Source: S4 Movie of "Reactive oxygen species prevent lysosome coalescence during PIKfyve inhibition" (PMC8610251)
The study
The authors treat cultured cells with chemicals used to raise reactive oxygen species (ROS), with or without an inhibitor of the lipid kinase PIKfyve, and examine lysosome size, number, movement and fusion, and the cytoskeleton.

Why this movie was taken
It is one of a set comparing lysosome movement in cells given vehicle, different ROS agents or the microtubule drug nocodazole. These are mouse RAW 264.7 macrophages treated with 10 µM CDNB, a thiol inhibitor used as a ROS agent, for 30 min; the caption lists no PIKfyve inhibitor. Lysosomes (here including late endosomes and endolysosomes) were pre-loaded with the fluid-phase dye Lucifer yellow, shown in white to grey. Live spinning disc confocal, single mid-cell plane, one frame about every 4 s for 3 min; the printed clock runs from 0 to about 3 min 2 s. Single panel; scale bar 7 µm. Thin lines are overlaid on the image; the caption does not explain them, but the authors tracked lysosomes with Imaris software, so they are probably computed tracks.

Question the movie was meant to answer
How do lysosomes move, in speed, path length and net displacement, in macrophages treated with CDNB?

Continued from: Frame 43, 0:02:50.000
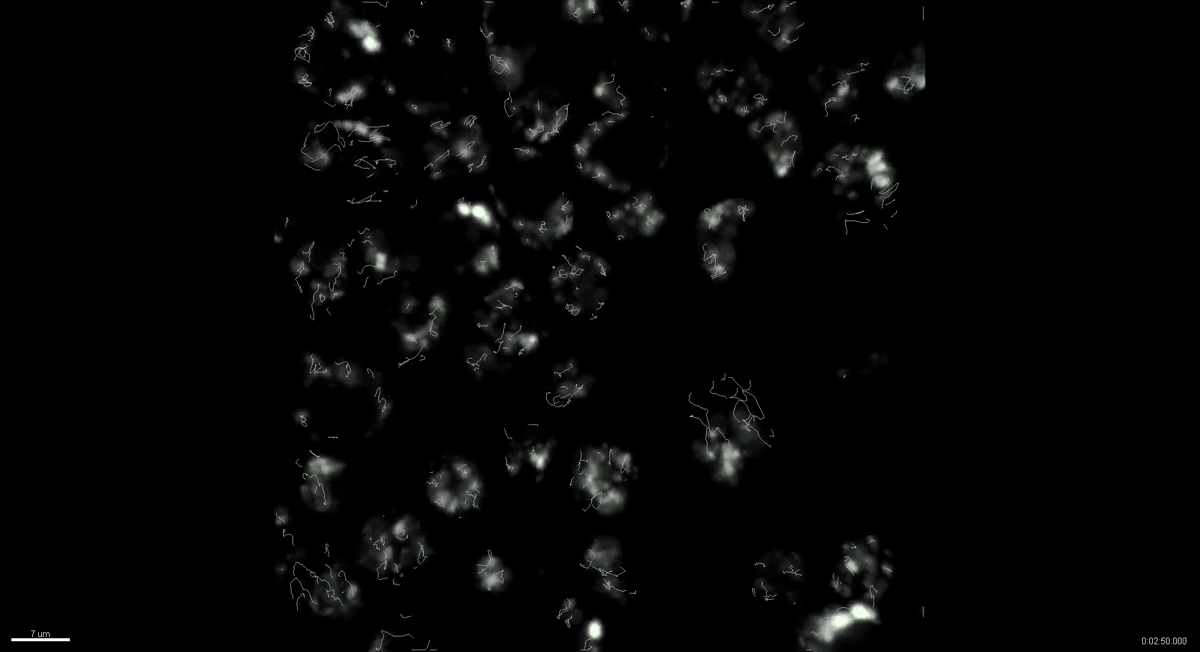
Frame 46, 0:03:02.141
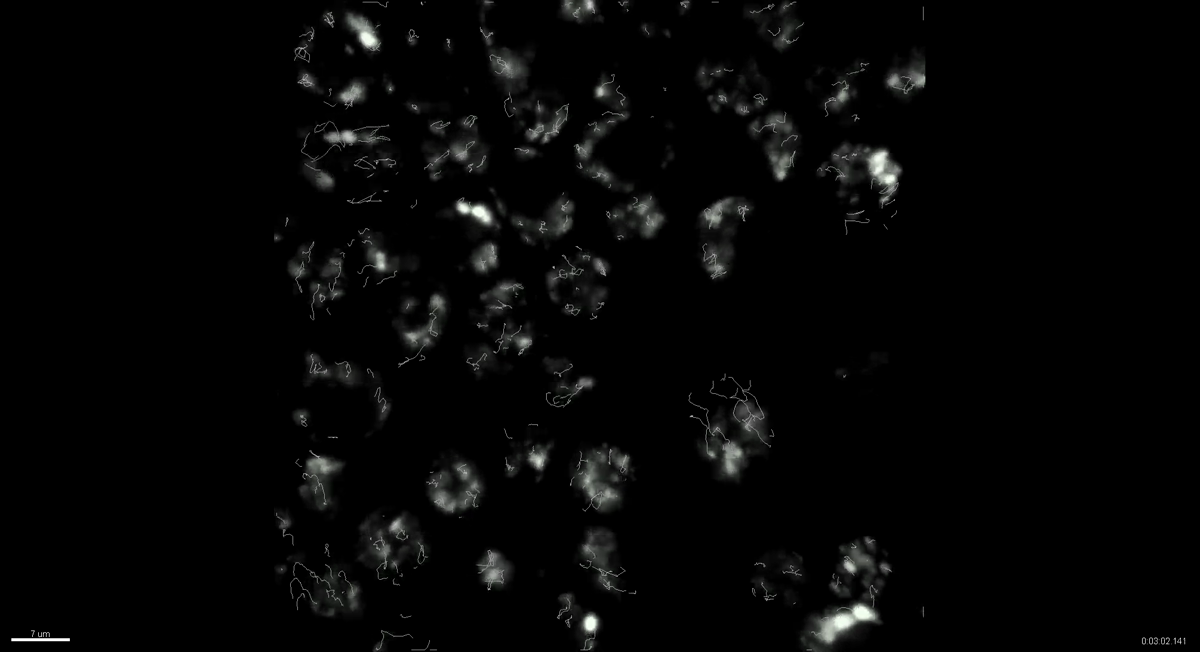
The macrophage with the looping track continues its second staggered transfer. Its hazy leading patch slides about 2.9 µm over 12 s (near 0.25 µm/s), along the loop's far edge and beyond it, slowing only slightly at the end. Behind it, the string of lysosomes brightens into a compact body with a smaller one ahead of it, and these advance about 2 µm. This repeat of the earlier two-stage entry, turning in the same sense around the loop, strengthens the case for contraction-driven cytoplasmic flow, although motor transport remains possible without actin or microtubule markers.

In the drifting cell, haze returns to the upper region its tracks had crossed, mostly in one 4 s step, while the lower group makes little net progress. The upper group's earlier fading was therefore probably at least partly tilting out of the plane, not just forward movement.

The two intense neighbouring bodies remain distinct after about 50 s, and most lysosomes elsewhere stay confined. Over three minutes, CDNB-treated cells thus retain lysosome movement, but the largest displacements probably include cell-shape change. Whether CDNB slows organelle transport requires the vehicle comparison.

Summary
RAW macrophages take up fluid and deliver it to lysosomes, so pre-loaded Lucifer yellow marks these compartments. Lysosomes normally alternate between microtubule-motor runs and confined jiggling, and their contacts permit fusion. After 30 min of CDNB, most lysosomes made only small local movements, and most cells kept their rings or one-sided clusters for three minutes, with no obvious general swelling.

Two cells moved their lysosomes far more. The brightest cell wholly in view shifted its lysosome groups in a shared direction but unequally, most steadily at 0:37–1:09 (about 0.1 µm/s in its faster group). It slowed until about 1:45, sped up by 2:10, then stalled as its upper group faded and partly returned, suggesting cell movement plus deformation and tilting. The macrophage with the looping track gathered lysosomes by 1:29 and sent them outward in two groups by 1:45. The second group turned back while the first was withdrawn by 2:30, and a similar transfer was under way at 3:02. Contraction-driven cytoplasmic flow is my best explanation, though no cytoskeletal marker confirms it. No fusion or fission could be established.

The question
Partly answered. Tracked spots in this movie moved less than 1 µm net over 16 s in over 90% of cases; over 40 s the median net displacement was about 0.7 µm and roughly 70% stayed under 1 µm. The largest displacements, roughly 2–4 µm at up to 0.45 µm/s, came from the looping-track cell, whose bright cluster covered about 24 µm between 0:24 and 2:38 yet ended within 1 µm of its start. In one vehicle movie measured the same way, frame-to-frame speed was similar (about 0.03 µm/s in both) and 40 s net displacement was smaller (about 0.5 µm). After subtracting the motion of neighbouring lysosomes the two were alike (about 0.4 µm), so the extra net displacement here probably belongs to moving or deforming cells. One nocodazole movie gave a lower step speed (about 0.02 µm/s). I see no clear slowing by CDNB in this pair, but with one movie each, four-second sampling, crowding and a single plane, short runs could be missed and a modest effect cannot be excluded.

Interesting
1. The looping-track cell swept lysosomes outward near 0:30, 1:35 and 2:44, roughly every 65–70 s, and each time they turned in the same sense: out across the loop and along its far side, with a return completed in the first two circuits. This could be a contraction wave or lobe travelling around the cell; in mouse embryo cells such waves circulate periodically, and contractile pulses generally recur every 60–200 s [PMC8982894]. Microtubule-depolymerizing drugs can induce Rho-driven blebbing in endothelial cells [PMC7339229]. I am confident of the repetition, but not of a true period or a CDNB effect; no comparably fast cluster movement turned up in the single vehicle or nocodazole movie. Image actin, microtubules and membrane for longer, with vehicle and a myosin II inhibitor.

2. Two intense neighbouring bodies, part of a row of three already present at the start, stayed about 1.6 µm apart and resolvable from about 1:57 to 3:02. They may be tethered without fusing, or simply crowded. The persistence is clear; true membrane contact is uncertain. Load separate cohorts with two dyes and measure content mixing in three dimensions.

3. Motility differed strongly between cells: most ring-shaped cells largely kept their arrangement, although one gradually filled its dark centre, while a few cells rearranged repeatedly. Uneven redox stress could explain this, but so could normal variation; confidence in the cause is low. Combine a glutathione sensor with tracking corrected for cell motion, in vehicle and CDNB.

